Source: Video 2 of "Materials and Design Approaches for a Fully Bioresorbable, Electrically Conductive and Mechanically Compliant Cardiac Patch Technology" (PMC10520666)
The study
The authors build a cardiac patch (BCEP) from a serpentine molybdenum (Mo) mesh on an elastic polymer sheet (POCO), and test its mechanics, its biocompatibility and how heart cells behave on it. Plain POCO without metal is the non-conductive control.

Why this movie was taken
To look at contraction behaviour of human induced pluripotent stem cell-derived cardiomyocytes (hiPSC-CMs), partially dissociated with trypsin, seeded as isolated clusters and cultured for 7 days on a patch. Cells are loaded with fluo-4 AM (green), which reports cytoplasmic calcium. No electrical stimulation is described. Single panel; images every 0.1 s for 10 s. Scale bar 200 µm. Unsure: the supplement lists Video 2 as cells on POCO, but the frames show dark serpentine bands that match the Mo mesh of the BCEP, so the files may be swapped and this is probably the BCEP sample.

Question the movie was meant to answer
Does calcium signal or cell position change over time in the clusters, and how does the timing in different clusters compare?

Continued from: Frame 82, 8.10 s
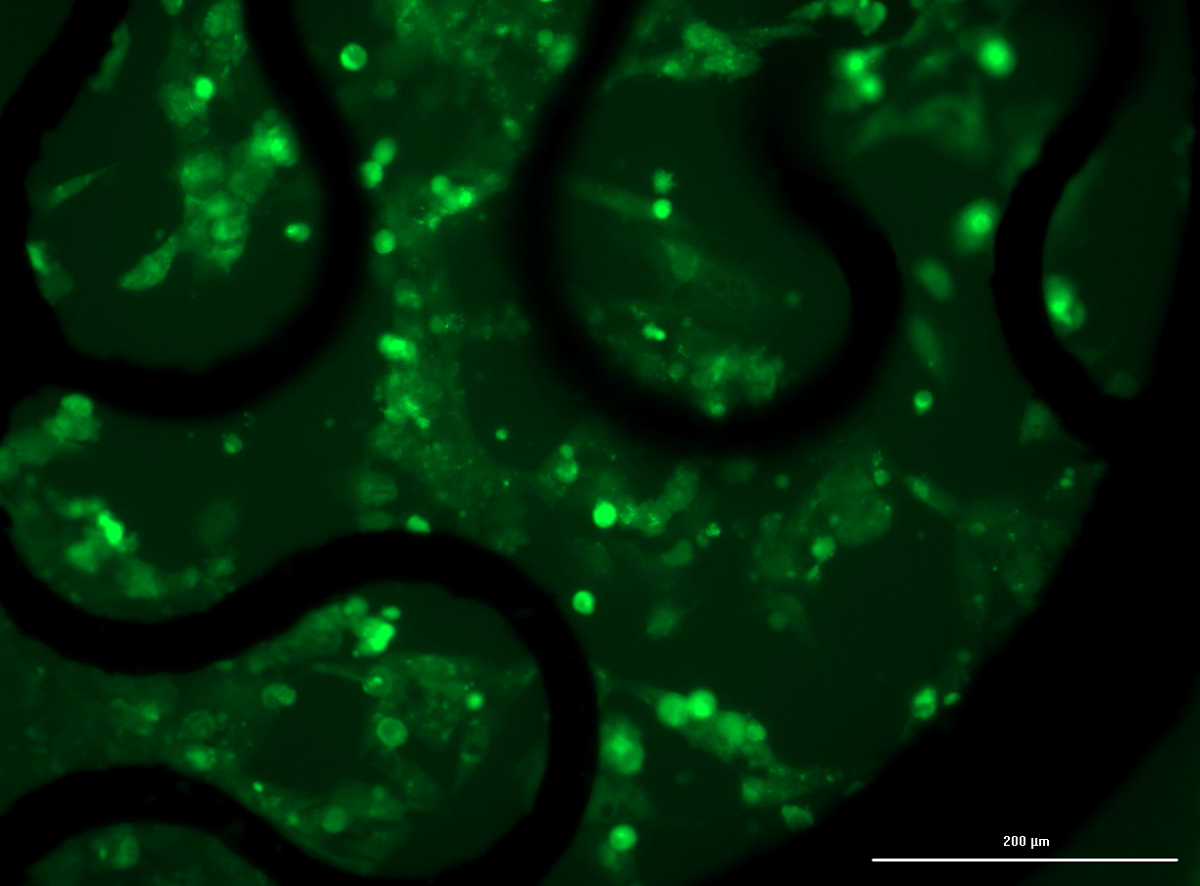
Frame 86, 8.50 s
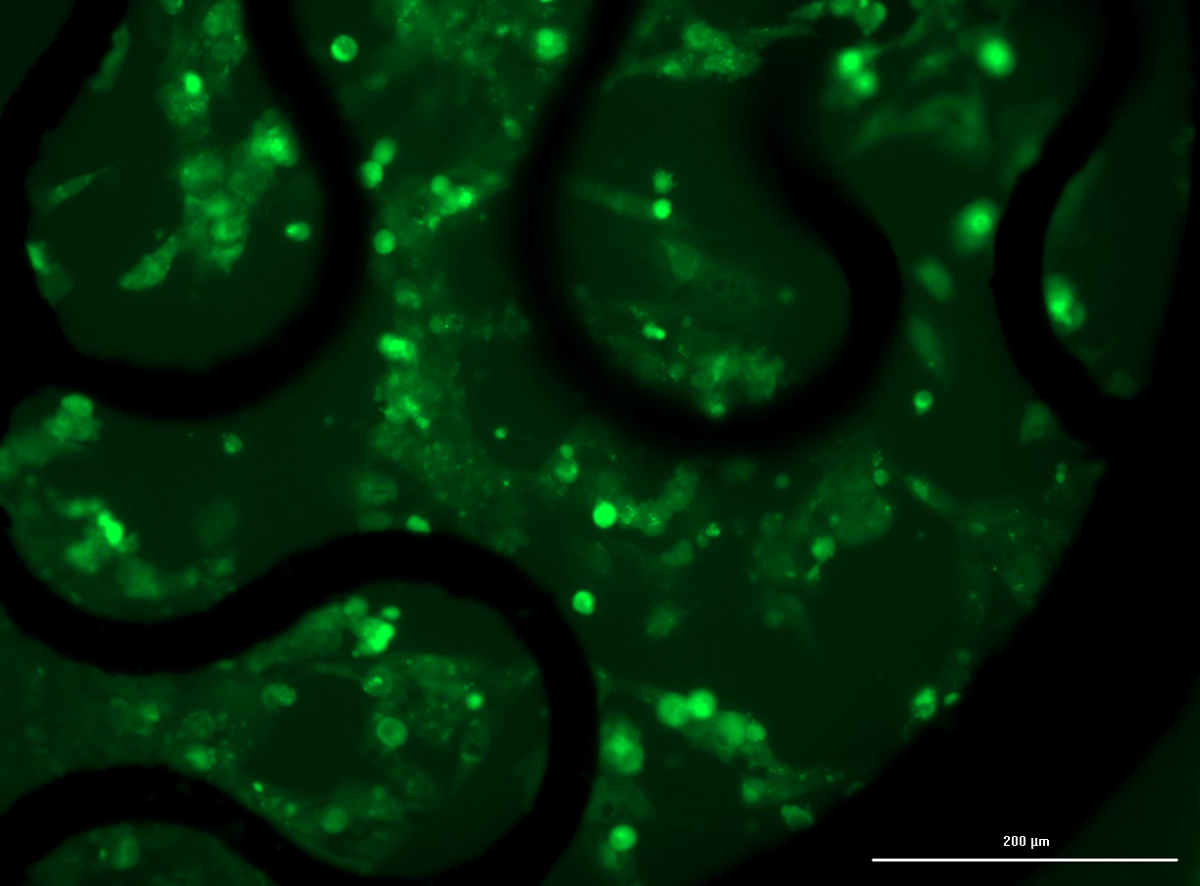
The attached cardiomyocytes stay in diastole together after their seventh beat, with no eighth calcium release by 8.50 s. Fluo-4 in the upper-left aggregate, central strip, lower-left sheet and rounded cluster near the solid edge stays close to its low level at 8.10 s, at most fading slightly, so SERCA and sodium-calcium exchange have probably finished most of their work. About 1.0 s has passed since the seventh onset, so the next beat is not yet late: intervals of 1.0 to 1.2 s allow it until about 8.7 s. No cluster fires early, so any slower-paced or faster-paced cells among them are not breaking from the shared rhythm.

Beside the band above the central strip, a round cell becomes much brighter and more distinct while its neighbours rest. It is probably a loose cell drifting out from behind the band, not a calcium transient. Other loose cells drift about 5 to 10 µm the same way as before during this calcium-quiet period, again fitting flow, and the attached clusters hold position.

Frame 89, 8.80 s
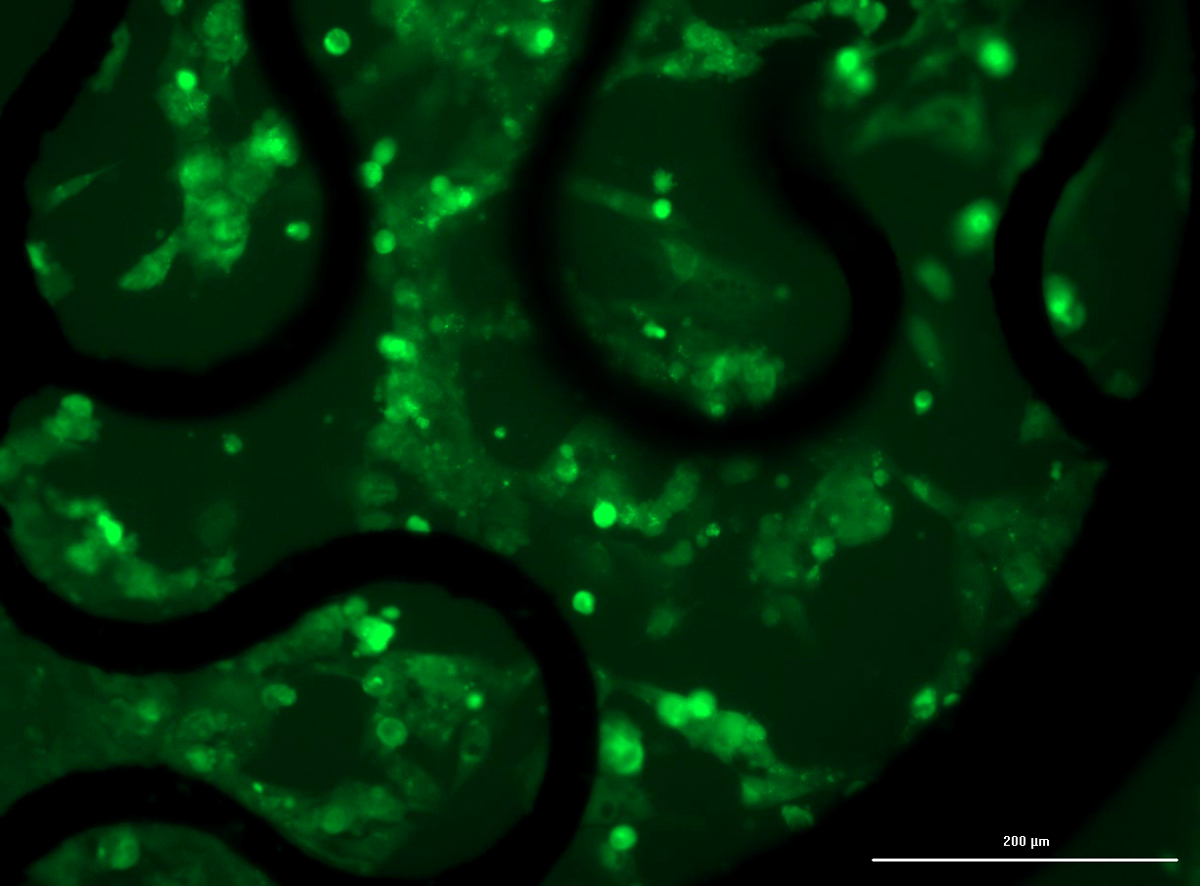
The attached cardiomyocytes fire an eighth time together, about 1.2 to 1.3 s after the seventh, so the beat arrives at the late end of the expected window. All clusters are still at rest at 8.60 s. By 8.70 s fluo-4 has begun to rise in the rounded cluster near the solid edge, and more faintly in the thin sheet beside it, the lower-left sheet, the chain below the lower band and the cluster inside the upper central loop, while the upper-left aggregate and central strip are still at rest. By 8.80 s all are bright. The rounded cluster thus leads again and the upper-left aggregate trails, the same order as in earlier beats. The early seventh beat did not reset the group to a faster rate: onsets average about 1.17 s apart, near 51 beats per minute.

The tapered processes facing each other across the lower band again brighten together, keeping a hidden bridge plausible. The round cell noted above the central strip drifts about 6 µm with other loose cells, supporting passive transport. Attached clusters still show no clear shortening, even as calcium nears its peak.

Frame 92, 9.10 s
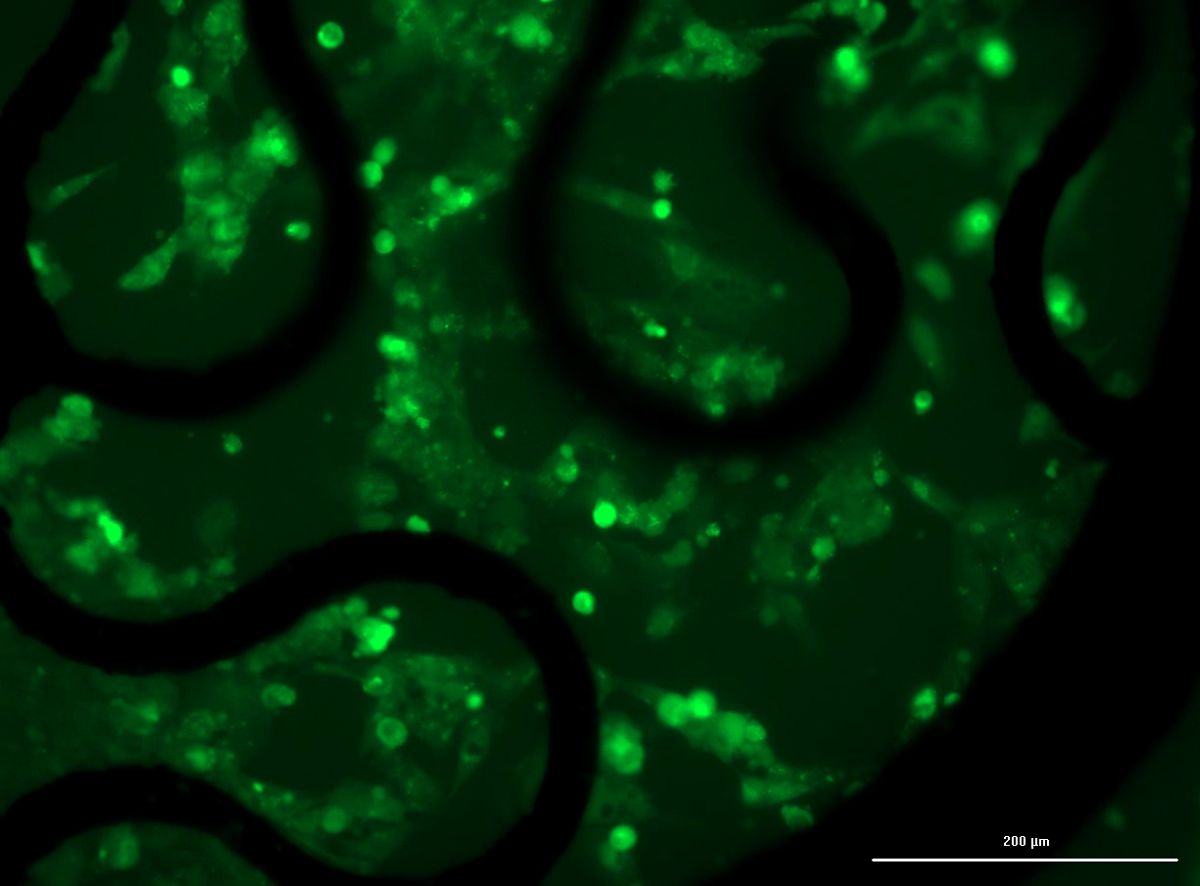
The attached cardiomyocytes clear the calcium of their eighth beat together. Fluo-4 is highest near 8.80 s, then falls steadily through 9.10 s, fastest in the rounded cluster near the solid edge and more slowly in the central strip, the lower-left sheet and the upper-left aggregate. As after earlier beats, this fits removal by SERCA and sodium-calcium exchange. Intervals of 1.0 to 1.3 s put the ninth beat at about 9.7 to 10.0 s.

In other fluo-4 recordings of iPSC-derived cardiomyocytes, contraction starts only after the calcium rise has begun and starts to fall slightly earlier than the calcium signal (PMC5754453), so this interval should include much of the contraction. Yet cluster margins and their fixed puncta hold position to within a fraction of a micrometre, so force is probably weak, nearly isometric against the patch, or blocked by poor myofibril organisation.

A faint, defocused loose cell crosses the gap beyond the solid edge, covering roughly 35 to 45 µm in 0.2 s, while sharper loose cells drift only about 5 to 12 µm the same way, again fitting faster flow higher in the medium.

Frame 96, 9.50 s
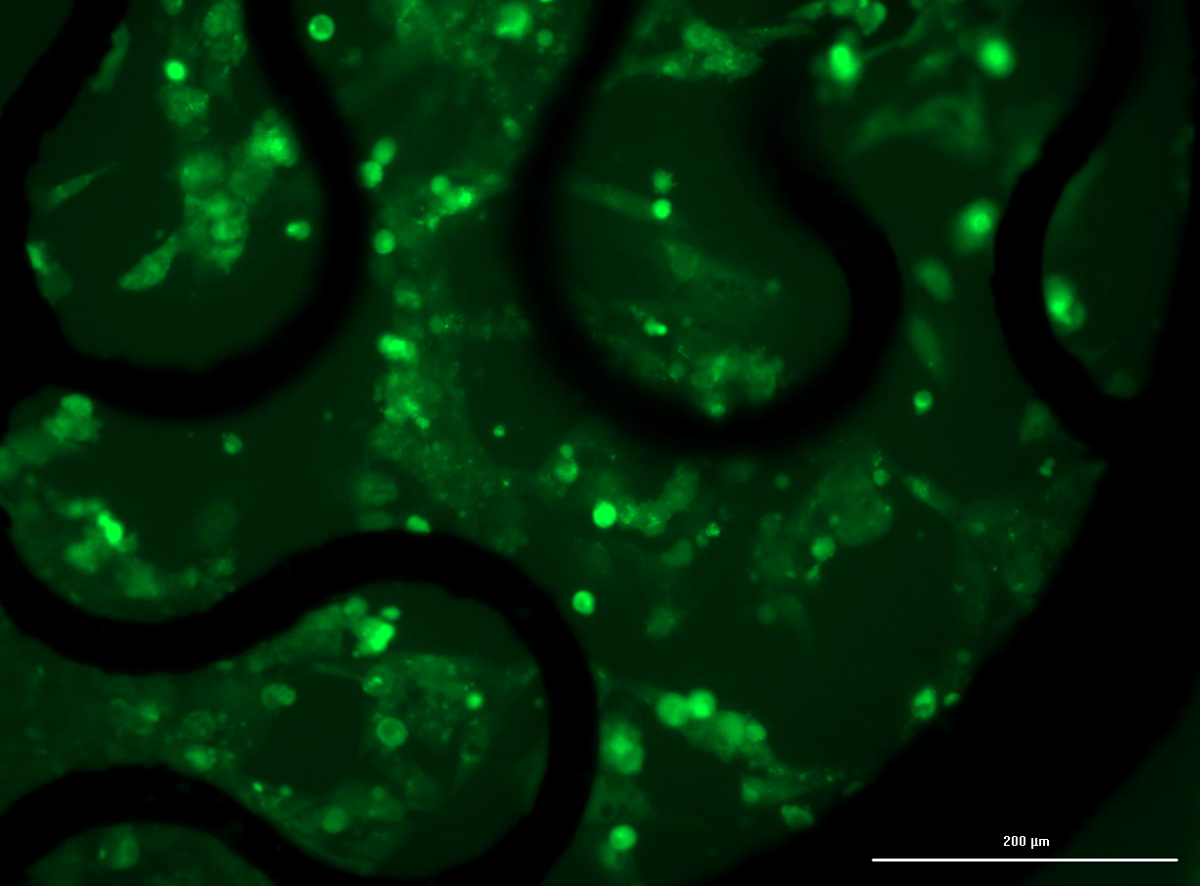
The attached cardiomyocytes finish recovering from their eighth beat and rest together in diastole. Fluo-4 fades slightly further in the lower-left sheet, the chain beyond the lower band and the central strip, mostly by about 9.30 s, then nearly levels off. This slow tail matches earlier beats, with no sign of calcium building up from beat to beat. No cluster fires early: at 9.50 s, about 0.8 s after onset, pacemaking cells are probably still depolarising toward threshold, so the ninth beat remains due at about 9.7 to 10.0 s.

Any remaining relaxation should finish within this interval, yet cluster margins and fixed puncta stay in place, so any relengthening is below what this movie resolves. Loose cells drift only about 4 to 8 µm in their usual direction, and the faint cell beyond the solid edge is gone from view, probably carried behind that edge. Drift continuing through diastole again points to flow.

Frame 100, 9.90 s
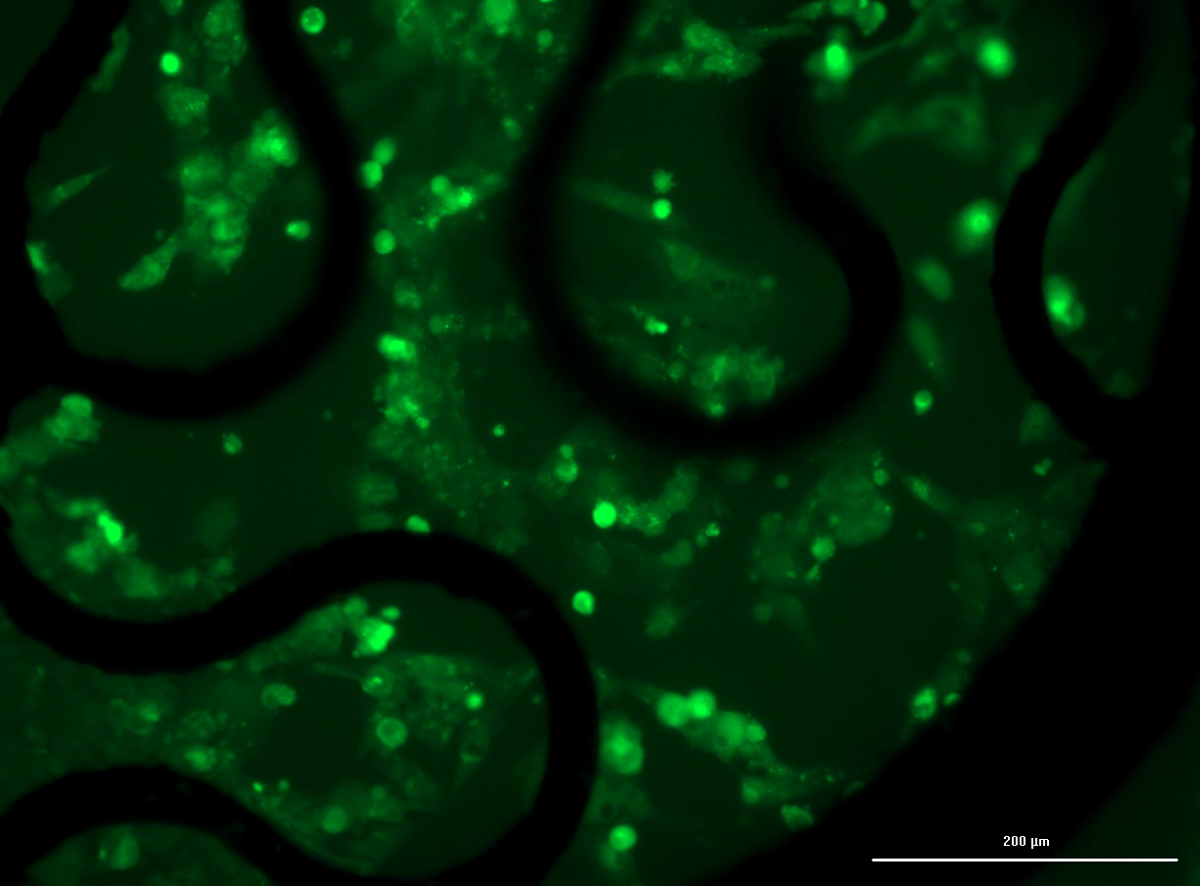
The attached cardiomyocytes are just starting their ninth beat, about 1.2 s after the eighth and within my forecast of 9.7 to 10.0 s. They rest together until 9.80 s. At 9.90 s fluo-4 begins to rise in the rounded cluster near the solid edge, by about a fifth of its usual swing, with smaller rises in the thin sheet beside it, the lower-left sheet and the cluster inside the upper central loop, while the upper-left aggregate and central strip are still at rest. This frame happens to catch the impulse part-way: the same cells lead and the same cells wait as in earlier beats, as expected if activation spreads through a coupled network. The bridging route and any contribution from molybdenum remain unseen, and the earliest cells in view need not be the pacemaker.

Loose cells drift only about 3 to 7 µm in their usual direction, mostly before any calcium rise, while a neighbouring round pair stays anchored. Passive flow explains this better than contraction, and it has been slowing since the start, as expected if an initial disturbance of the medium is dying away. The attached clusters hold position, so eight completed calcium beats have produced no clearly resolved shortening.

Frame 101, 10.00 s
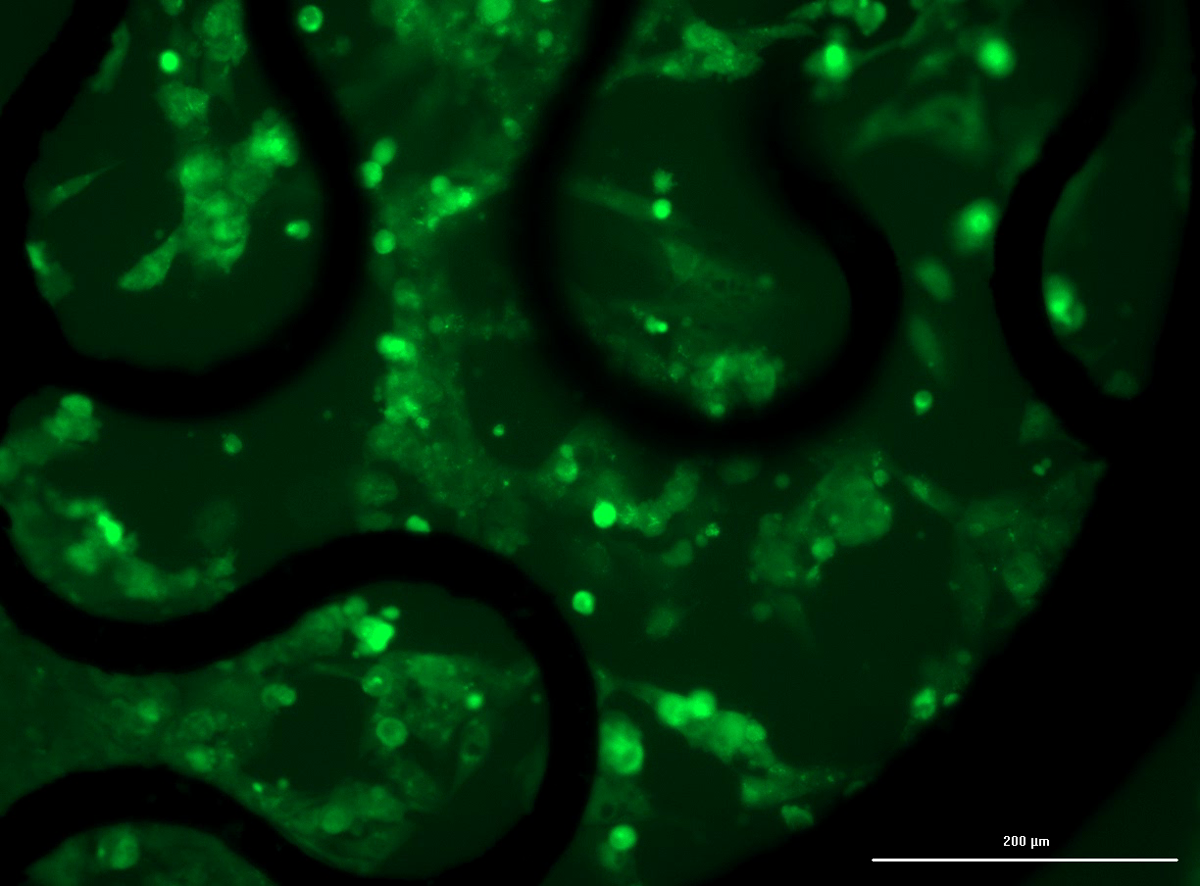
The attached cardiomyocytes complete the upstroke of their ninth beat together. Fluo-4, which had only begun to rise at the solid-edge side, is now high in the upper-left aggregate, central strip, lower-left sheet, upper central loop, rounded cluster and thin sheet near the solid edge, while the slender spindle cell in the upper-left window barely changes. The upper-left aggregate and central strip make their whole rise within this last 0.1 s step, starting after the rounded cluster as in earlier beats. The interval is about 1.2 s; across nine beats intervals span about 1.0 to 1.3 s and average about 1.18 s, near 51 beats per minute. A shared rate with a fixed order is what one pacemaking source driving a coupled network would give.

As calcium rises, thin cytoplasm shows faintly between the central strip and the next cluster, suggesting that clusters within this window are joined by flat cells. The tapered processes facing each other across the lower band brighten too, but any bridge there stays hidden. Loose cells drift only about 2 µm, and attached clusters show no clear shortening this early.

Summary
Attached hiPSC-cardiomyocytes fire as one group without pacing. Probably, a spontaneously depolarising source excites coupled cells, calcium entry triggers sarcoplasmic reticulum release, and SERCA and sodium-calcium exchange then clear the cytosol; fluo-4 shows only the calcium step. Nine beats begin near 0.5, 1.7, 2.9, 4.1, 5.3, 6.5, 7.5, 8.7 and 9.9 s. Every measured responding cluster takes part in every beat, brightening within one or two 0.1 s frames and fading over roughly 0.5-0.8 s. Intervals average about 1.18 s (51 beats per minute): five near 1.2 s, then one of about 1.0 s, one of about 1.3 s and one of 1.2 s. The rounded cluster near the solid edge loses half its rise in about 0.12 s, the lower-left sheet and upper-left aggregate in about 0.2 s, so they handle calcium differently. The spread cell crossed by the kymograph follows the same early beats faintly; the bright streak between about 4.7 and 7.8 s is loose cells crossing. Loose cells drift through beats and rests alike and slow with time, as in flow dying away.

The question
Partly answered. Calcium clearly changes, by about 10-30% above rest depending on cluster. Timing matches within 0.1 s but is not identical: where sampling catches the upstroke (0.5, 1.7, 2.9, 4.1, 8.7 and 9.9 s), the rounded cluster leads, the lower-left sheet follows closely, and the central strip and upper-left aggregate come last, probably by 20-75 ms. That fits an impulse spreading through coupled cells, although different calcium kinetics could add to the delay and the pacemaker may lie outside the view. Position changes belong to loose cells; attached clusters and mesh shift together by 2-3 µm over the movie, with no beat-linked contraction above a few tenths of a micrometre. In the companion movie, whose field has no visible bands, the main network beats at nearly the same rate, but one group skips some beats and another lags by 0.2-0.3 s and skips more. Following was therefore more complete here, but one field each and possibly swapped files leave molybdenum's role unanswered.

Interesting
1. Cardiomyocytes on opposite sides of opaque bands beat together in a repeated order, and tapered processes face each other across the lower band. Hidden cells may carry the impulse, possibly including non-myocytes, since fibroblasts can link cardiomyocytes electrically with added delay (PMC3123623). Coupling is likely, its route uncertain. Imaging from the other side, connexin-43 staining, gap-junction block or cutting the bridge, with faster voltage imaging on metal and plain POCO, would test this.

2. Nine calcium beats produce no resolved shortening. Immature myofibrils, resistance from the patch or simply small movement could explain this. I am fairly sure of the absence at this resolution, not of its cause. Sarcomere reporters, traction measurements and higher-magnification tracking during a myosin inhibitor would separate these.

3. The slender spindle cell in the upper-left window stays nearly unchanged while neighbouring aggregates fire. It may be a non-myocyte or an uncoupled or damaged myocyte; its weak response is clear, its identity a guess. Troponin T and vimentin staining, viability dye and local stimulation after imaging would distinguish them.

